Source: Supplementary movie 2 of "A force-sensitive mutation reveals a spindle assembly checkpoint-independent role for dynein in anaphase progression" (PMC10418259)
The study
The authors use gene editing to make missense mutations in the Drosophila Dynein heavy chain (Dhc) and examine their effects in flies, and in some cases on purified motors and in simulations. One mutation, S3372C, changes a serine to a cysteine in the domain that binds microtubules.

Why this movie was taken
It is part of the description of mitosis in early (preblastoderm cycle) embryos, comparing control embryos with S3372C embryos, meaning those laid by mutant mothers. Jupiter-GFP (green) labels microtubules and Asterless-Cherry (magenta) labels centrosomes. There are two panels side by side; they carry no genotype label in the frames seen, but the caption's order suggests control on the left and S3372C on the right. Each frame is a single focal plane from a live embryo, taken by spinning disk confocal microscopy, 5 s apart, with pixels binned 2 x 2. The printed clock (min:s) runs from 00:00 to 11:00. Scale bar 10 µm.

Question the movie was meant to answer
How do microtubules and centrosomes look and behave over time in control and S3372C embryos?

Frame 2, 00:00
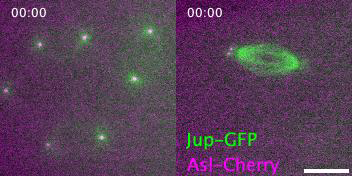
The early fly embryo is a syncytium: its nuclei share one cytoplasm and, in wild type, divide nearly in synchrony about every ten minutes, running on proteins loaded by the mother. That is why the mother's genotype matters here. Centrosomes nucleate microtubule asters, which help build a bipolar spindle around each set of chromosomes. From other work, dynein, which walks toward microtubule minus ends, focuses spindle poles, tethers centrosomes to them and strips checkpoint proteins from kinetochores. S3372C alters its microtubule-binding domain, so the movie asks which of these jobs suffers. A title card at the start names the two embryos, so the genotypes are certain.

The control embryo looks to be in interphase or just approaching mitosis. Its centrosomes, marked by single Asterless dots, are about 10-12 µm apart within each pair, each carries a small Jupiter-labelled aster, and no spindle has formed.

The S3372C embryo already has an assembled spindle, about 16 µm long and 6 µm wide, with converging microtubules and a dim centre where chromosomes, which are unlabelled, probably sit. This suggests prometaphase or metaphase. Two Asterless dots about 1 µm apart lie just beyond one pole. In fly embryos, daughter centrioles normally gain Asterless only as they separate from their mothers at the end of mitosis (PMC4046630), so a pair on an assembled spindle is unexpected and may mean that this spindle was already delayed. The other pole shows no clear dot; its centrosome could be missing or outside the single focal plane. The two embryos start at different stages, so only their later behaviour can be compared.

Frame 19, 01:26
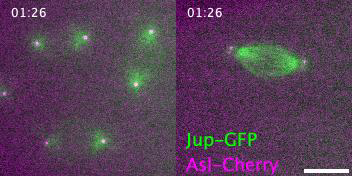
The control embryo is entering mitosis. Its paired centrosomes, roughly 10-12 µm apart, change little for the first minute. From about 01:00 Jupiter-labelled microtubules build up on the side of each aster that faces the partner centrosome, and by 01:26 that side is more than twice as bright as the outer side, which has hardly changed. That puts the earlier frames in prophase. The one-sided growth probably marks nuclear envelope breakdown at about 01:00-01:20, which lets microtubules invade the nuclear region and be stabilised near chromosomes, though neither envelope nor chromosomes are labelled. The Asterless dots stay at the outer tips of these forming half-spindles.

The S3372C spindle keeps about the same length and shows no anaphase, although 86 s is too short to call this an arrest. An Asterless dot appears beyond its second pole, faintly by about 00:30 and clearly by 00:55, so that centrosome was probably out of focus rather than missing. Dots at both ends lie slightly outside the brightest microtubules, hinting at loose attachment. The dim centre has partly filled in, through either microtubule rearrangement or a focus shift.

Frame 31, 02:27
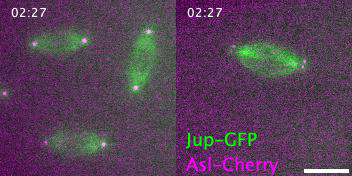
The control embryo completes bipolar spindle assembly within about a minute. From each centrosome, Jupiter-labelled microtubules extend toward the partner. The two halves merge first in one spindle, by about 02:07, and the other two are largely continuous by 02:27. The centrosomes move apart by less than 1 µm, so microtubules fill a space set by earlier separation; growth and stabilisation near the chromosomes probably drive this more than further pole separation. This supports the earlier reading of nuclear envelope breakdown and suggests prometaphase. Asterless sits right at the spindle tips, as expected if poles and centrosomes are firmly coupled.

The S3372C spindle keeps its length, with no anaphase after nearly two and a half minutes of observation, but has become slightly wider, from about 6 to 7 µm. In a single plane this could be a real spreading of microtubules or a different level of the spindle. The delay is becoming suggestive, but its start was not seen. Its centrosomes stay just outside the brightest pole microtubules. At the second pole, two Asterless dots are now resolved about 1.2 µm apart from about 01:41, matching the pair seen at the first pole from the start. Both centrosomes therefore probably contain separated centrioles although the spindle has not entered anaphase.

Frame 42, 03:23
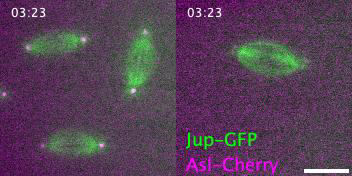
The control spindles are maturing from prometaphase toward metaphase. Jupiter-labelled microtubules now fill each spindle as a continuous, tapered array, with Asterless still at or very near both tips. One spindle lengthens from about 11 to 12.5 µm, partly perhaps by tilting into the focal plane, while the other two gain only about 0.2-0.5 µm. They are probably approaching a steady length, at which outward and inward forces balance while kinetochores attach. None has entered anaphase, about two minutes after the inferred envelope breakdown.

The S3372C spindle holds its roughly 16 µm length, with bright, focused poles, so in this spindle the mutant dynein still supports pole focusing. Microtubules bow around a dim centre, again consistent with chromosomes there, and anaphase is still absent at 03:23, strengthening the case for a metaphase delay. The two Asterless dots at the second pole stay about 1.2-1.4 µm apart until 03:02, supporting a real pair, then fade with the dots at the opposite pole. Focus drift or bleaching is likelier than centrosome loss.

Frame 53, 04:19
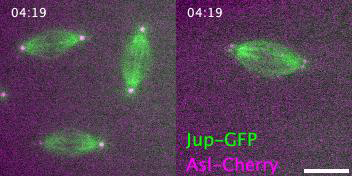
The control spindles settle into a metaphase-like state. Asterless dots move apart slowly, by roughly 0.5-1 µm, giving pole-to-pole lengths of about 13.5-14 µm. Jupiter signal gathers toward the poles, and two spindles now show a dimmer middle, where aligned chromosomes probably exclude microtubules. This slow stretch, without separation into two halves, fits outward sliding nearly balanced by inward forces rather than anaphase. Centrosomes remain at the spindle tips, about three minutes after the inferred envelope breakdown.

The S3372C spindle still holds its roughly 16 µm length, bowed microtubules and focused poles, with no anaphase by 04:19. Its steady length argues against collapse and suggests a sustained metaphase-like state. A checkpoint that stays active could hold it there, but so could a block beyond the checkpoint, and nothing labelled here reports on either. Asterless returns at both ends by 04:19, so its earlier fading was mainly focus drift rather than bleaching or centrosome loss. Each pole again shows two dots, about 1.1-1.2 µm apart, at or just outside the pole microtubules.

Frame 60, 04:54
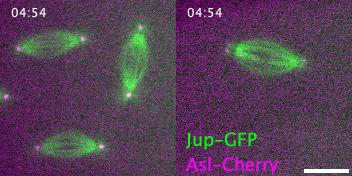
The control spindles now lengthen faster, which may be the start of anaphase. The upright spindle speeds up first, from about 04:24, and the other two follow by about 04:50. Their paired Asterless dots move apart by about 0.7-1.5 µm in 35 s, giving pole-to-pole lengths of roughly 14.3-15.3 µm. In the upright spindle, Jupiter-labelled microtubules thin in the middle while the polar regions stay bright. Microtubule sliding that begins to outweigh inward forces could drive this, with the shared cytoplasm keeping the three spindles nearly in step. Without a chromosome marker or two separated halves, late metaphase remains possible.

The S3372C spindle body does not measurably lengthen, and its microtubules still bow around a dim central slit, so a metaphase-like state persists at 04:54. Asterless remains faint just beyond both poles. Control dots also sit 1.8-2.6 µm outside the brightest microtubules, but there Jupiter signal continues out to almost every dot; at one mutant pole the dots lie about 1.2 µm outside the spindle's edge, with weak Jupiter around them. Somewhat looser attachment or weaker nucleation at that mutant centrosome is therefore plausible, though one spindle cannot establish it.

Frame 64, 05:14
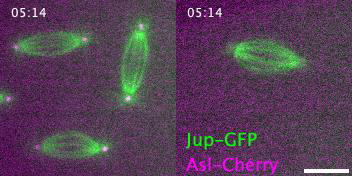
The control embryo is probably entering anaphase: its spindles lengthen faster, which strengthens the earlier suspicion. Paired Asterless dots separate by another 0.7-1.1 µm in only 20 s, reaching about 15-16.5 µm, and the centrosome of a fourth, mostly unseen spindle also moves. Jupiter-labelled microtubules now outline the sides of the most upright spindle around a dimmer interior, while its poles stay bright. Chromatids are unlabelled here, but in a chromatin-labelled control from the same study this bowed outline appears as chromatids separate inside it. In fly embryos generally, anaphase B begins when depolymerisation at the poles slows, so that kinesin-5 sliding of overlapping microtubules pushes the poles apart (PMC5192431); that probably applies here. Centrosomes travel with the poles, so their coupling holds under this outward motion.

The S3372C spindle gains no measurable length and keeps its bowed microtubules around a dim slit, so it remains metaphase-like at 05:14. Its Asterless dots fade at both ends, as they did earlier before returning, so focus drift is again likelier than loss.

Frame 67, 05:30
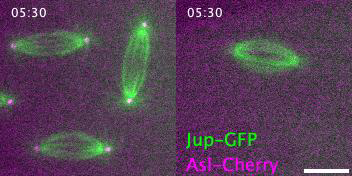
The control spindles keep elongating together, as expected if anaphase B is now under way. Paired Asterless dots gain another 1.0 µm or so in 16 s, reaching roughly 16-17.5 µm, while the visible centrosome of the fourth spindle also continues to move. The speed has risen from about 0.035-0.055 to about 0.065 µm/s and is now nearly the same in all three spindles, so a late-metaphase fluctuation is less likely. Jupiter-labelled microtubules stay continuous from pole to pole along the spindle sides. Such continuity fits overlapping microtubules sliding apart, probably driven by kinesin-5, while the dim interior probably contains separating chromatids. Asterless stays with the moving poles.

The S3372C spindle does not elongate: its microtubules still bow around a central slit, which looks slightly clearer, perhaps through a small focus change. Its sustained metaphase-like state now contrasts with a control that has gone from spindle assembly to probable anaphase within the same recording. Asterless remains undetectable at its poles, so centrosome attachment cannot be judged here.

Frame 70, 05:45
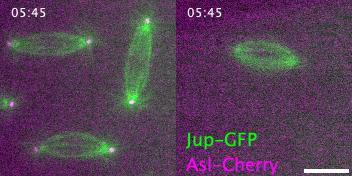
The control spindles remain in probable anaphase B, and elongation is slightly faster. Paired Asterless dots gain about 1.0-1.3 µm in 15 s, reaching roughly 17-18.5 µm at about 0.06-0.09 µm/s, and they separate progressively, as steady sliding would produce. Jupiter signal thins along the spindle bodies and concentrates in compact patches near the poles, leaving fine microtubules along the sides. Kinetochore fibres shortening as chromatids move poleward, together with overlapping microtubules sliding apart, could produce this, though chromatids are unlabelled. Asterless still travels with the poles, even where a dot sits more than 1 µm beyond the brightest microtubules, so a small gap does not by itself mean a centrosome has detached.

The S3372C spindle stays the same length, bowed around its central slit, with no sign of anaphase. Its Jupiter signal and slit contrast fade, and Asterless remains undetectable; continued focus drift is likelier than microtubule loss, because the outline is preserved.

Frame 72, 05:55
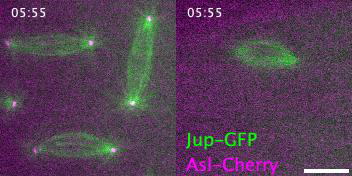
The control spindles continue probable anaphase B at a steady pace. Paired Asterless dots separate by another 0.6-0.9 µm in 10 s, reaching roughly 17.5-19 µm, and the fourth spindle's visible centrosome keeps moving too. At 0.06-0.10 µm/s, sliding shows no sign of slowing. Fine Jupiter-labelled microtubules fan out around several poles, especially those of the upright spindle, whose astral signal has been building since elongation began rather than in this interval. In fly embryos, falling Cdk1 activity during mitotic exit favours longer astral microtubules, which help keep neighbouring nuclei apart; that probably applies here, though a focus change may contribute. Microtubules still run continuously along the spindle sides, and Asterless stays with the poles.

The S3372C spindle shows neither elongation nor aster growth, as expected if it has not begun mitotic exit. Its bowed outline persists while Jupiter signal fades further and unevenly, which still fits focus drift better than disassembly. Asterless remains undetectable, so its missing asters are weak evidence: the centrosomes may lie outside the plane.

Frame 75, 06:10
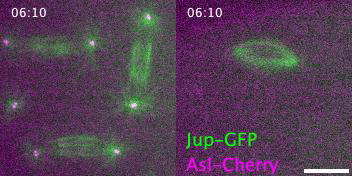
The control embryo is moving from anaphase B into telophase, and its spindles are being remodelled into central spindles. At 06:00 Jupiter-labelled microtubules still run nearly to the poles. By 06:05 they thin beside the centrosomes, and by 06:10 each spindle is a roughly 10 µm bundle array separated by dim gaps from two compact asters. Polar microtubules, including shortened kinetochore fibres, have probably disassembled while overlapping midzone microtubules stay stabilised. The gaps probably hold the unlabelled daughter chromatids as nuclei begin to reform; in a kinetochore-labelled control from the same study, dark reforming nuclei fill these gaps. Asterless dots gain only about 0.4-0.8 µm in 15 s, so elongation is slowing. Asterless also resolves into two dots at the fourth spindle's centrosome and at one pole of the lower spindle. This suggests centrioles disengaging; because daughter centrioles first gain Asterless as they separate at the end of mitosis in fly embryos (PMC4046630), the second dot may also report new Asterless loading.

The S3372C spindle keeps its length, tapered ends and central slit, with no midzone remodelling. Its Jupiter contrast begins to recover, which fits focus drift as the cause of the earlier fading; Asterless remains undetectable.

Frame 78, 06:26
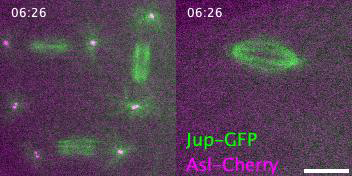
The control embryo is consolidating its central spindles in telophase. The Jupiter-labelled bundles shorten from roughly 9.5-11 µm to 8.5-9 µm and become brighter and blunt-ended, while the gaps to the asters widen. Microtubules outside the overlap are probably still depolymerising as midzone crosslinkers, such as the PRC1 homologue Feo, and kinesins stabilise and compact what remains; neither is labelled. The Asterless dots gain only about 0.3-0.7 µm in 16 s, so elongation is nearly finished. At the lower pole of the upright spindle, Asterless stretches into an elongated double signal, and pairs remain visible at two other centrosomes, which supports progressive centriole disengagement ahead of the next cycle.

The S3372C spindle stays about 15-16 µm long, tapered, and bowed around a narrower slit, with no midzone. Its Jupiter signal brightens along both sides and poles, probably as more of it comes into focus, so its microtubules have not been lost. The metaphase-like state therefore persists at 06:26; Asterless is still undetectable.

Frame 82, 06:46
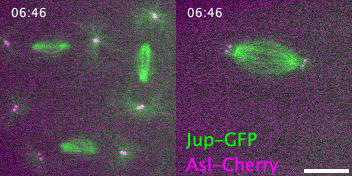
The control embryo has essentially finished anaphase B and is compacting its central spindles. Asterless dots separate by no more than about 0.6 µm in 20 s, and not measurably in the upright spindle. The Jupiter-labelled midzones keep their length of about 8-9 µm but narrow by 0.5-1 µm and brighten in all three spindles, and their ends become clearly brighter than their middles. Crosslinkers and motors probably bundle the surviving overlap more tightly; a crowded overlap might also leave less room for Jupiter, though fewer microtubules there would look the same. Asterless begins to resolve into two dots at the upright spindle's lower pole, extending the pattern of probable centriole disengagement.

The S3372C spindle remains about 16 µm long and metaphase-like. Asterless reappears at both ends by 06:46, so its centrosomes had been out of focus, and each pole again shows two dots, now about 1.3 µm apart, just beyond the microtubules. Such pairs were present at one pole from the start and at the other from 01:41, so mutant centrioles separated before or early in the recording without anaphase, whereas control pairs became clear only at mitotic exit. Prolonged mitosis may have allowed this: in human cells, mitotic delay causes early centriole disengagement (PMC5474744). Fine microtubules fill much of the central slit, most simply because the focal plane shifted.

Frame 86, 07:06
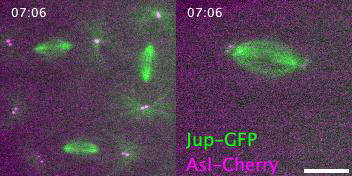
The control embryo has stopped elongating its spindles and is now remodelling within telophase. Asterless separation changes by no more than about 0.5 µm in 20 s, with no consistent direction, leaving the centrosomes roughly 19-21 µm apart. The Jupiter-labelled midzones stay about 8-8.5 µm long and reach their greatest brightness, with ends brighter than middles in all three. Only the lower one still narrows, so bundling of the antiparallel overlaps is probably nearly complete. The upper-left spindle's outer centrosome now also shows two Asterless dots, and the pair below the upright spindle becomes clearer, so centriole disengagement appears to be spreading. Fine microtubules radiate farther from that lower centrosome, as expected for interphase-like asters that will space the daughter nuclei.

The S3372C spindle stays bipolar and about 16 µm long, with no anaphase. Control spindles went from inferred envelope breakdown to probable anaphase in about 3.5 min, so this state has already lasted at least twice as long. Its Asterless pairs blur and dim as the central slit becomes clearer, most likely another focus shift.

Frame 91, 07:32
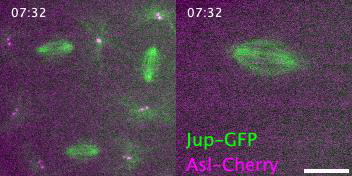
The control embryo is beginning to dismantle its central spindles in telophase, while its centrosomes prepare for the next cycle. The Jupiter-labelled midzones shorten by roughly 0.5 µm, to about 7-8 µm, and all dim, reversing their earlier brightening, while their ends remain brighter than their middles. Continued depolymerisation from the ends near the reforming nuclei could cause the shortening. Their width changes little, so the bundles are losing microtubules rather than spreading. Asterless separation changes by only about 0.3-0.7 µm, so the poles have essentially stopped moving. The upper centrosome of the upright spindle now resolves into two dots by 07:32, leaving only one visible centrosome as a clear single dot and extending the pattern of probable centriole disengagement.

The S3372C spindle remains bipolar and metaphase-like, with bowed microtubules around its slit and no midzone. Its Asterless pair stays visible just beyond one pole until about 07:16, then fades together with Jupiter signal, again most likely through focus drift.

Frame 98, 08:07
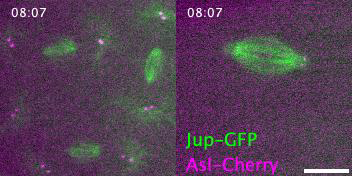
The control embryo is pushing its centrosome cycle forward while its central spindles disassemble. In most visible pairs, the Asterless dots move apart, from about 1 µm to roughly 1.1-2.0 µm; the lower spindle's right-hand centrosome, nearly a single spot at 07:32, becomes a clear pair. Disengaged centrioles are therefore probably separating to form the next cycle's two spindle poles. Motors probably drive this; dynein at the actin-rich cortex contributes in later cycles, when nuclei lie at the embryo surface (PMC3069073), but that may not apply before then. One centrosome still appears single. The Jupiter-labelled midzones dim, and two shorten to about 7 µm while the upright one stays near 8 µm, so the overlap bundles are probably losing microtubules at different rates, although focus could affect their brightness.

The S3372C spindle remains about 16 µm long, bowed and without anaphase, dimming at 07:42 and then recovering. Asterless reappears just beyond one pole at 08:02 and the other at 08:07, so both centrosomes persist near a bipolar, metaphase-like spindle and their absence was again a focus effect.

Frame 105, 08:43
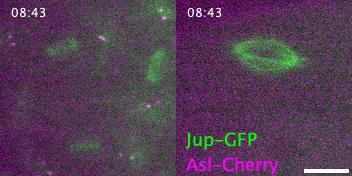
The control embryo is finishing telophase: its centrosomes move toward their next-cycle positions as the central spindles break down. In the clearest pairs, Asterless dots separate from about 1.1-2.0 µm to 1.8-2.6 µm, and the last single-looking centrosome resolves into two by about 08:28, so every one seen clearly has now split. Jupiter-labelled midzones lose about a third or more of their brightness but barely shorten, and the bright ends fade at least as fast as the middles, until the lower one is almost even along its length. Their overlap bundles are therefore probably losing microtubules along their whole length, perhaps as crosslinkers dissociate. Focus may add to the dimming, and the upright midzone persists longest.

The S3372C spindle stays bipolar, with no anaphase or midzone. Its slit widens into an oval as microtubules in front of or behind it probably leave the focal plane. Asterless remains just beyond one pole until 08:38. At 08:43, faint Jupiter signal lies there, suggesting that this centrosome still nucleates some microtubules outside the spindle body.

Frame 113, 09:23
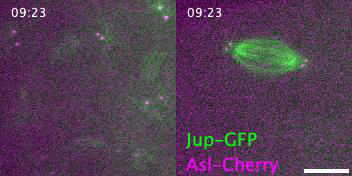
The control embryo is completing mitotic exit: its central spindles come apart while its centrosomes move faster toward their next-cycle positions. Jupiter-labelled midzones fade progressively and by 09:23 are only faint, broad haze, the upright one lasting longest. Their overlap bundles have probably disassembled, although focus drift, which also dims the lower spindle's right-hand Asterless pair, may exaggerate the loss. In the four clear pairs, Asterless dots move apart by another 0.7-1.1 µm, to about 1.4-3.5 µm, so separation continues as the midzones vanish, as expected for centrosomes splitting around reforming nuclei.

The S3372C spindle remains bipolar and metaphase-like, its slit filling mainly through a focus shift. Asterless appears at 08:48 where faint Jupiter signal lay at 08:43, supporting the reading of a nearby centrosome. By 09:23 each pole has two dots, roughly 1.3-1.6 µm apart, just beyond the microtubules. These pairs have separated only slightly from the 1.0-1.2 µm first seen, so the mutant centrosomes probably have disengaged centrioles without the wider migration seen after control mitotic exit.

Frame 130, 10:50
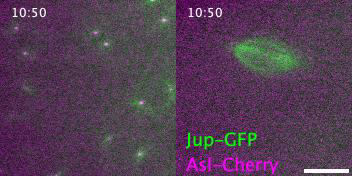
The control embryo is preparing the next cycle: every centrosome pair that can be followed moves apart. Asterless separation in four pairs grows from about 1.3-3.5 to 3.4-7 µm in 87 s, and another pair returning to focus reaches about 8 µm. These distances approach the roughly 10-12 µm seen at 00:00, so the centrosomes are probably moving toward opposite sides of unlabelled daughter nuclei to set the next spindle axes. Each nucleates its own small Jupiter-labelled aster. The last midzone haze disappears by about 09:54, so separation continues without central spindles. From other work, motors such as dynein and kinesin-5 contribute, and the actin cortex does so once nuclei reach the surface.

The S3372C spindle remains bipolar, about 16 µm long and without anaphase at 10:50, now at least three times the control's inferred assembly-to-anaphase time. This strongly supports arrest before anaphase, though not its cause. Asterless stays beside one pole until about 10:10, then blurs as Jupiter dims, probably mainly through focus drift.

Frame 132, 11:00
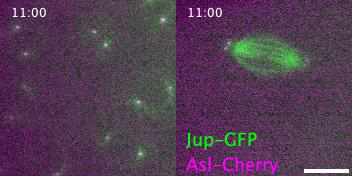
The control embryo is still separating its centrosomes for the next mitosis. Four Asterless pairs gain roughly 0.2-0.6 µm in 10 s, reaching about 3.8-8.2 µm, close to the limit of measurement but in the same direction as before. Each of the clearer centrosomes keeps a small Jupiter-labelled aster, and no new spindle has formed, so this embryo has gone from one prophase almost to the next within the recording.

The S3372C spindle ends the movie bipolar, about 16 µm long and without anaphase. Its bright poles and bowed fibres sharpen, and two Asterless dots about 1.3 µm apart return just beyond one pole, confirming that the earlier blurring was focus drift. The spindle is now about 7.5-8 µm wide, against about 6 µm at the start, so it has slowly broadened without elongating. In this embryo the mutant dynein therefore permits a bipolar spindle with focused poles and centrosomes nearby, while anaphase fails. Impaired removal of checkpoint proteins from kinetochores could explain this, but so could defective chromosome attachment that keeps the checkpoint active, or a need for dynein at anaphase onset that is independent of the checkpoint. None is reported by these labels, and only one mutant spindle is seen.

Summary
In the syncytial fly embryo, nuclei share one cytoplasm and maternally loaded proteins, while centrosomes and microtubules build each spindle. The control embryo started in prophase with separated centrosomes. Its asters became one-sided from about 01:00, probably marking nuclear envelope breakdown, and bipolar spindles formed by 02:27. A metaphase-like state around 04:19 gave way to probable anaphase, with elongation speeding up from about 04:24 in one spindle and 04:50 in the others, probably by microtubule sliding. It peaked at 0.06-0.10 µm/s near 05:45-05:55. By 06:10 microtubules had cleared near the centrosomes, leaving central spindles. Elongation ended near 06:46, and the central spindles disappeared by about 09:54. Asterless dots split into pairs from about 06:00, at every well-seen centrosome by about 08:28, and were about 4-8 µm apart by 11:00, approaching the next spindle axes.

The S3372C embryo held one bipolar spindle, about 16 µm long, for all 11 minutes, without elongation, a midzone or aster growth. In the imaged plane it slowly broadened from about 6 to 7.5-8 µm. Its Asterless signal came and went with focus, but showed pairs from 00:00 at one pole and 01:41 at the other.

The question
The movie answers descriptively, but only partly in general. Control microtubules and centrosomes pass from prophase (00:00) through spindle assembly, elongation (from 04:24), central spindle formation (06:10) and centrosome separation (07:32-11:00). The S3372C spindle stays metaphase-like in every frame, with focused poles and paired Asterless dots just outside them when in focus (00:00, 06:46, 11:00). This strongly supports arrest before anaphase without spindle collapse or gross centrosome loss. It cannot show the cause, because chromosomes, kinetochores and checkpoint proteins are unlabelled. One mutant spindle, one focal plane and an unseen arrest onset limit generality: a companion movie of the same study shows another S3372C spindle that also fails to enter anaphase, but is barrel-shaped, with asters some micrometres from its poles.

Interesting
1. Mutant poles carry Asterless pairs about 1-1.5 µm apart from early in the recording, without anaphase, whereas control pairs become clear around mitotic exit. Daughter centrioles normally gain Asterless as they separate at the end of mitosis (PMC4046630), and in human cells mitotic delay causes early disengagement (PMC5474744). The pairs may therefore mean that arrest began well before 00:00, while wider separation requires exit. Confidence is moderate for the pairs, low for the mechanism. Test: super-resolution centriole imaging in S3372C and in control embryos arrested by proteasome inhibition.

2. The mutant field holds one spindle, while the control field holds parts of four. S3372C embryos may arrest in a very early cycle, when nuclei are few; this could also explain the spindle's slightly greater length than control metaphase spindles (13.5-14 µm). Confidence is low, since the field is small. Test: count nuclei and spindles in whole, DNA-stained embryos of known age, and compare matched cycles.

3. Control central spindles have brighter ends than middles, in all three spindles from about 06:46 to 08:07. Dense crosslinkers might limit Jupiter binding at the overlap, or there may be fewer microtubules there. Confidence is moderate for the pattern, low for the cause. Test: image Feo and labelled tubulin with Jupiter in z-stacks.

